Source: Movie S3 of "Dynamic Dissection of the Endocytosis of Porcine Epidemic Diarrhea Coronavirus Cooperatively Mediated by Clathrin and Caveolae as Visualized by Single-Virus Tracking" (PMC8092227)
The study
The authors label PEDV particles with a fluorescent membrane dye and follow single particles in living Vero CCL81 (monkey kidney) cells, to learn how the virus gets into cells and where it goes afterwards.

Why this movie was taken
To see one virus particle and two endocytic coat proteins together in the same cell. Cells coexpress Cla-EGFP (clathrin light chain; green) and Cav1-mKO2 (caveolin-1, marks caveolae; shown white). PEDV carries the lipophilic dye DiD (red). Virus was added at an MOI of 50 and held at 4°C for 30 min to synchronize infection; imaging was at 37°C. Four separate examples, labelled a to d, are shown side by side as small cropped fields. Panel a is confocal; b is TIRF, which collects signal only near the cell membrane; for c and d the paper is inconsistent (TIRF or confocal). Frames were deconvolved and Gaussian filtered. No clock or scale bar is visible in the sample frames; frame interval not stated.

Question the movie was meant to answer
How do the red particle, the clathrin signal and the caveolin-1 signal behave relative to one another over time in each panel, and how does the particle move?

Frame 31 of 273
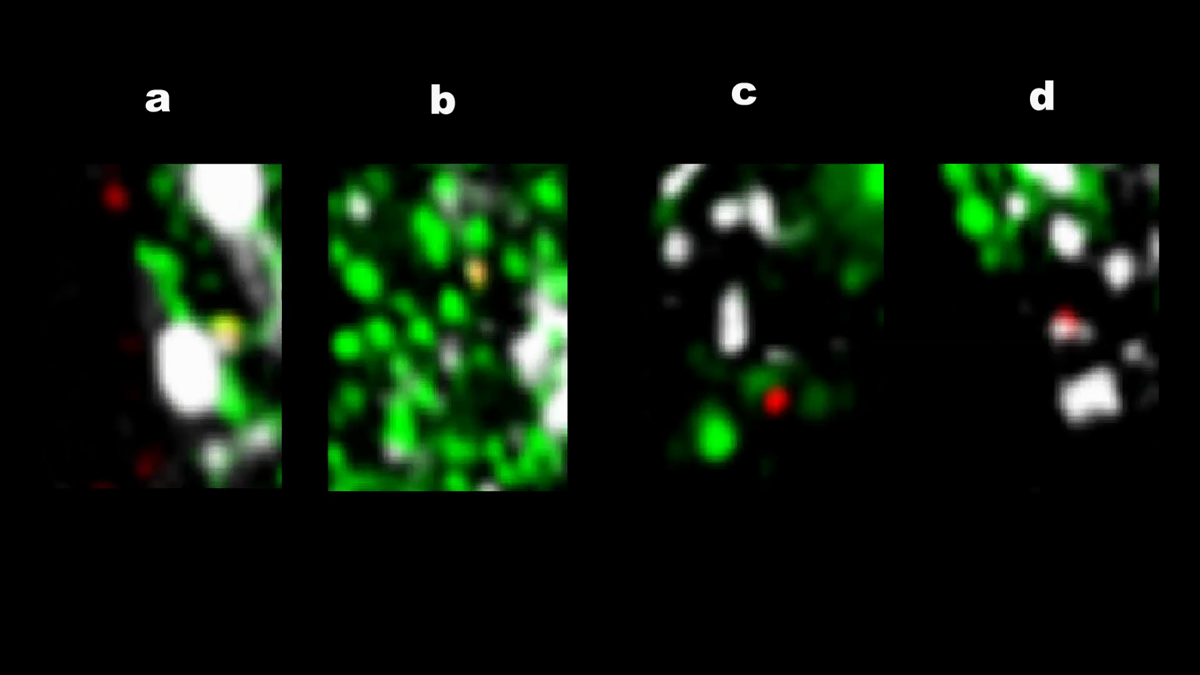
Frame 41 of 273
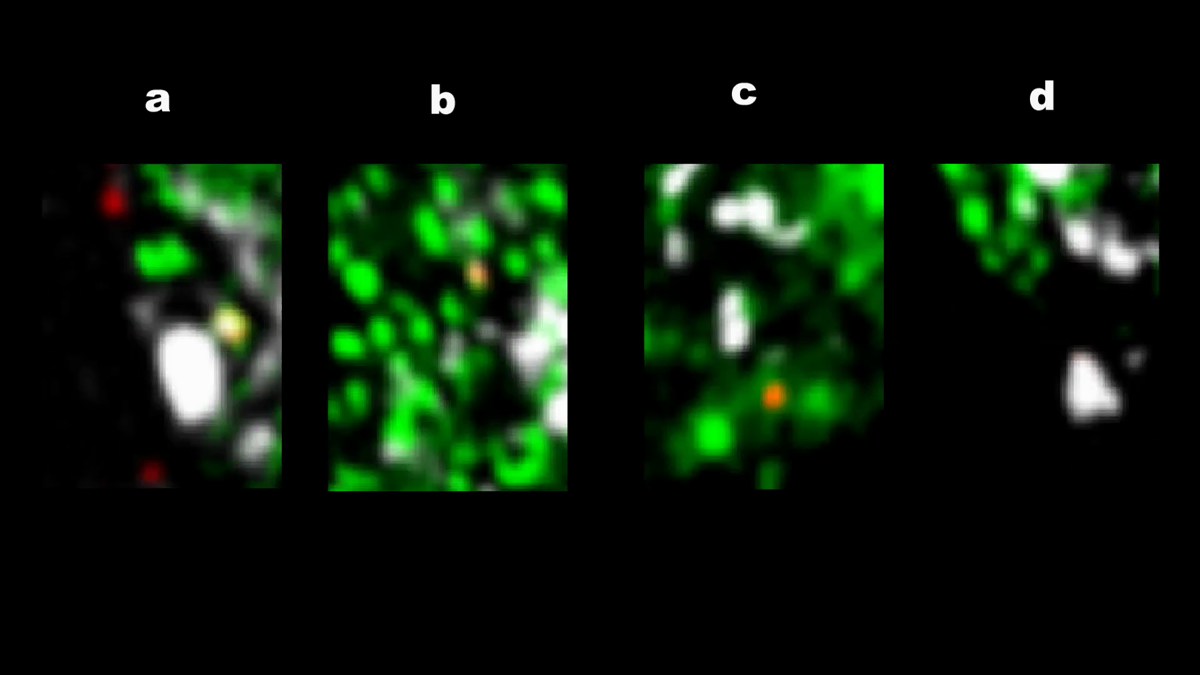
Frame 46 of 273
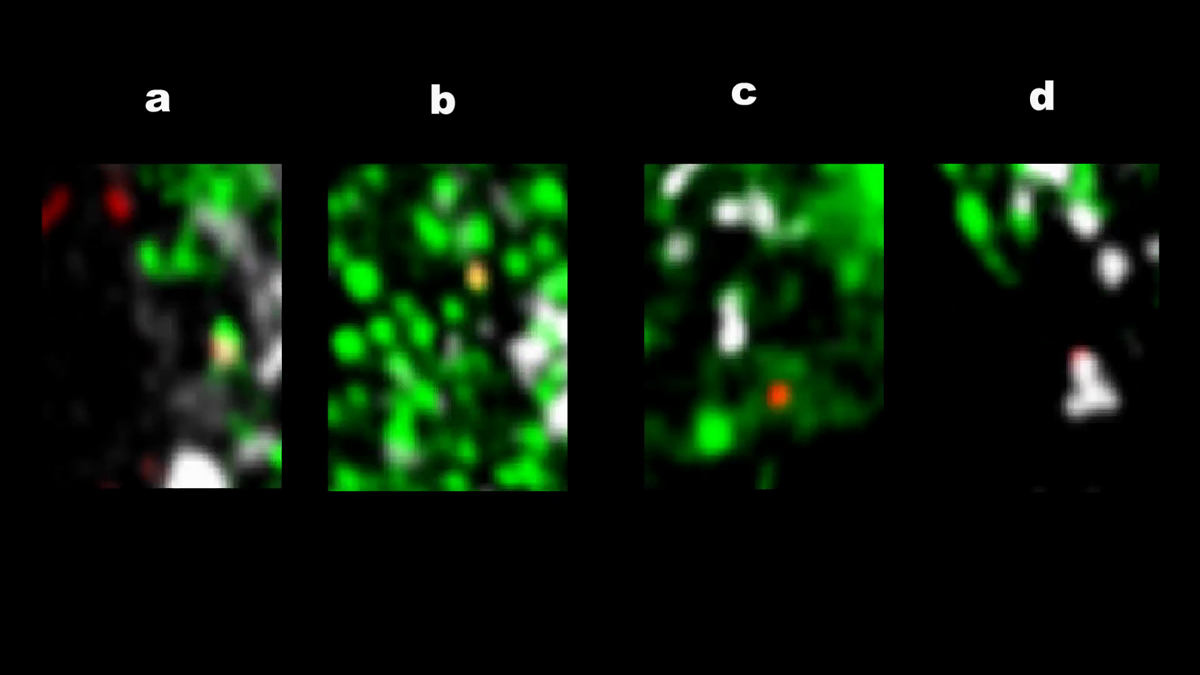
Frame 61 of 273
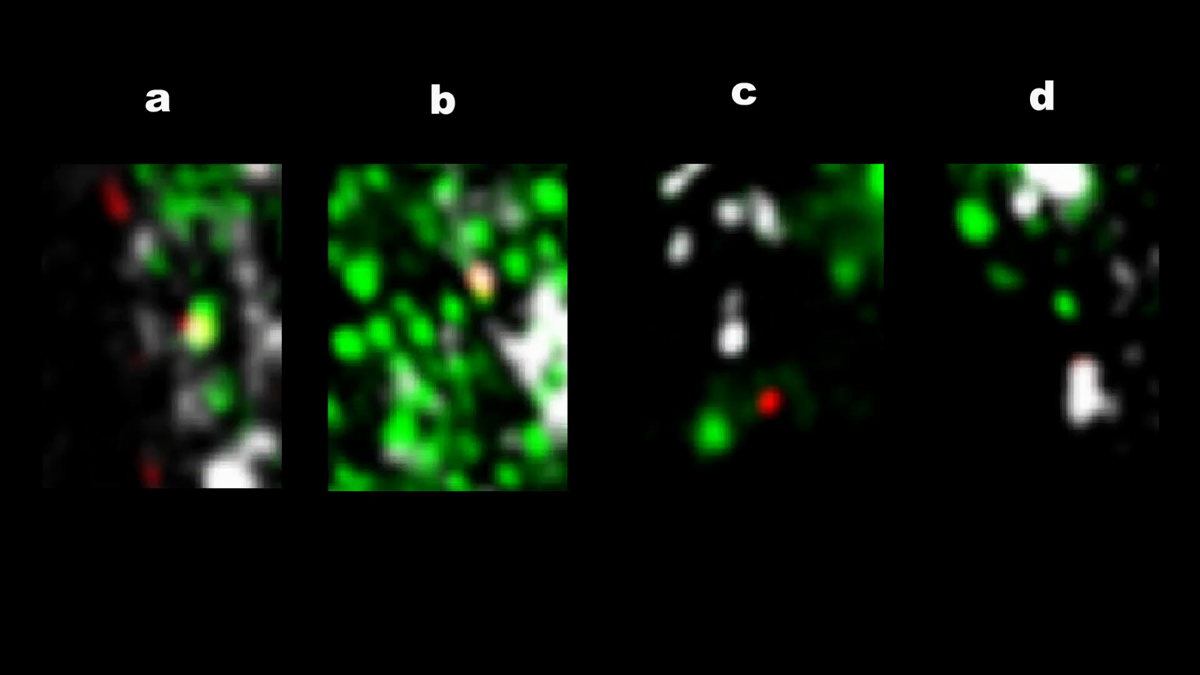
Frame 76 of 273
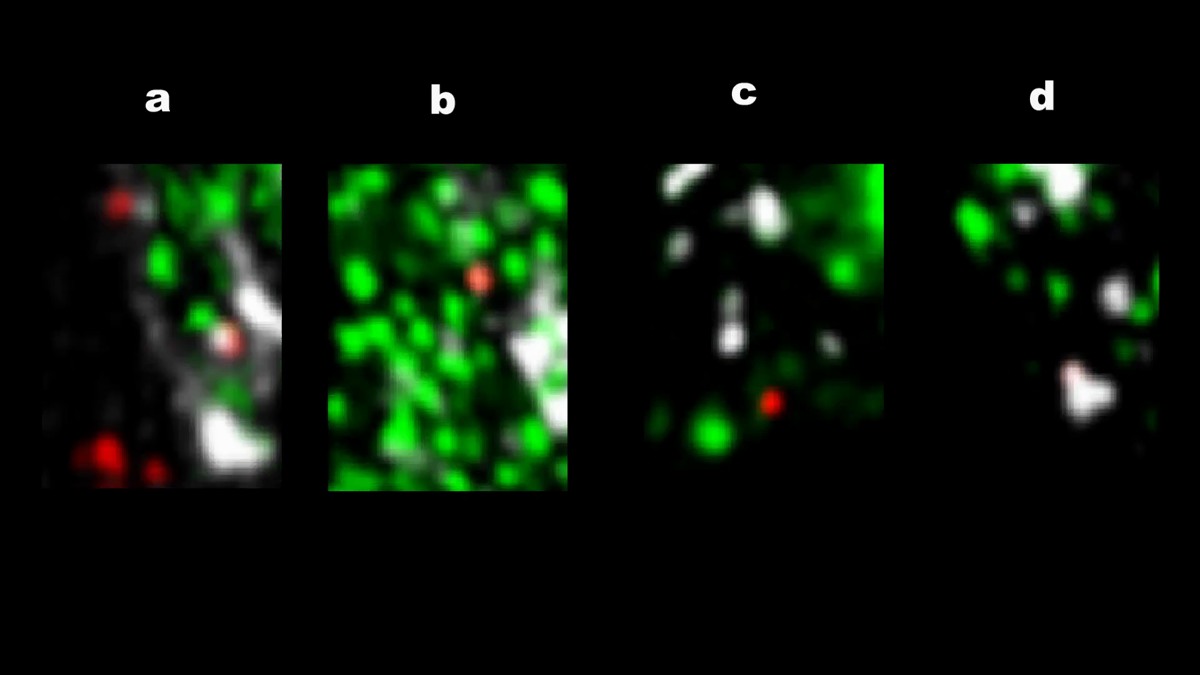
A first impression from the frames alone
The caveolin-1-associated virus shuttles back and forth along nearly one line, and both separations from the body go the same way. Seen: from docking to its final position the virus moves almost entirely along one axis, with much less sideways spread. It goes down to the body, out (116), back (121), out to the tip of an elongated body (131-151), then away (170-171) and into the upper cluster (178). Both departures head toward that cluster, and the first takes the virus back near where it started. The body is stretched toward the virus at 170 and compact once the virus is clear at 171. Established: carriers on microtubules can reverse under opposing motors, and pulled membrane tubules can break. Inference: the virus may sit at the pulled tip of a caveolin-1 carrier on a single track, with a failed and then a successful pull-off. Earlier notes call this tethered back-and-forth but do not note the shared axis and direction.

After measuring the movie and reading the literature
Virus visits a caveolin body, leaves, returns, leaves
In one example, a coronavirus particle that has gained caveolin signal settles beside a larger caveolin body, is seen away from it at a single time point, is back at the next, and later leaves for good; the path looks straight mainly because of the final run, and the paper already plots this track.

No test of cause could be run: no cytoskeleton is labelled, no inhibitor was used, and raw channels are not available. What follows is one virus, in one panel, with two separations, the first lasting a single time point.

The event is real. Panel d has about 41 time points, each repeated five times. The virus starts pure red, gains caveolin signal, moves to a larger caveolin body, stays beside it, appears clear of it once, is back at the next point, and finally runs to an upper cluster. Neighbouring structures do not shift at these moments.

Its geometry is less remarkable than reported. From docking to the end the track is 6.3 times longer than wide, beyond simulated random walks, but mainly because of the final run. The part holding the first excursion has a ratio of 1.9, typical of a random walk. The two departures differ by about 30 degrees, which chance gives about one time in six, and the return leg is about 45 degrees off vertical.

The stretching is ambiguous. The body's top edge follows the virus, yet its aspect ratio does not depend on virus distance. In 4 of 8 time points of the elongated period, body and companion spot are separated by a dip; in the others they are not. Just before the final separation the strand is nearly continuous, and it is compact one point later. The body itself stepped up about 44 pixels before the virus left, which the first reader missed.

I favour, at about even odds, a virus with its own caveolin spot that docks, leaves and re-docks by ordinary transport. Against this, the companion spot is not separable while docked, and at one point the virus has almost no caveolin under it while a spot lies ahead. A delay between colours could explain that, but support is weak: it fades without three points, fails a rank test with automatic picking, and is absent in Movie S5b. A pulled tubule and chance crowding both remain possible. White saturation hides red over the body, so a 'tip' position is not secure.

The paper already plots this track, with its loop, in Fig. S2J, and its speed peaks in Fig. 6L; the passages read do not discuss the return. The same group reported bidirectional PEDV movement along one microtubule (PMC7872075). I found no repeat in S2, in S4 by sampled frames, or in the other S3 panels. What is left as new is one instance of separating and rejoining, and one step of the body.

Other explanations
1. Virus on a tubule pulled from the body, failed then successful scission: about 25%. For: nearly continuous 121 px strand at t34 (dip 0.12), compact body at t35, body stepping the same way at t33, long body without a dip in the other 4 of 8 points of t25-32. Against: dips in 4 of 8, aspect ratio unrelated to virus distance, virus seen well clear of the body at t24 with no strand (dip 1.00). The strand is one sample and could be motion blur.
2. Chance crowding or overlap of independent membrane structures: about 20%. For: one virus, resolution limit, virus without white at t23, single-sample excursion, about 16% chance of similar directions. Against: contact lasting about a minute and return to the same body.
3. Display bias: white saturation hides red (no red excess at t9), pushing apparent position to the body's edge. About 5% as full explanation; it cannot make the isolated positions at t24, t35 and t36, but it weakens any 'tip' claim.
Field drift is rejected (shifts near zero).

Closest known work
Nearest opened: PMC7872075 (passages), same-group tracking of single PEDV in Vero cells with labelled microtubules, dynein and kinesin-1; reports bidirectional movement along the same and along different microtubules. Same: virus, cells, reversing motion. Differs: no caveolin, no docking body.
PMC8092227 (opened): plots this same track without discussing it.
Abstract openings only: PMC2789326, PMC3185697 (adenovirus bidirectional transport); PMC9359993 (kiss-and-run of Rab5 vesicles with sorting endosomes); PMC9274145, PMC5412567 (endosome bud and tubule fission).
Left as new: one instance of a virus separating from and rejoining a caveolin body, and the body's own step before the final departure. Six searches returned no such report, which is not proof of absence.

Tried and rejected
Field drift: rejected. Splicing: points are repeated 5x; panel d frozen after about 206. First registration attempt failed on a software option. Special linearity of the first excursion: rejected (1.9 against random-walk median 2.1). Elongation scaling with virus distance: not found. Colour-lag model: suggestive with hand-picked spots, fragile on dropping points and absent in S5b, weak with automatic picking; no longer used as main evidence. A check's simple tracker skips points, includes frozen repeats in S3a and failed for S5a.

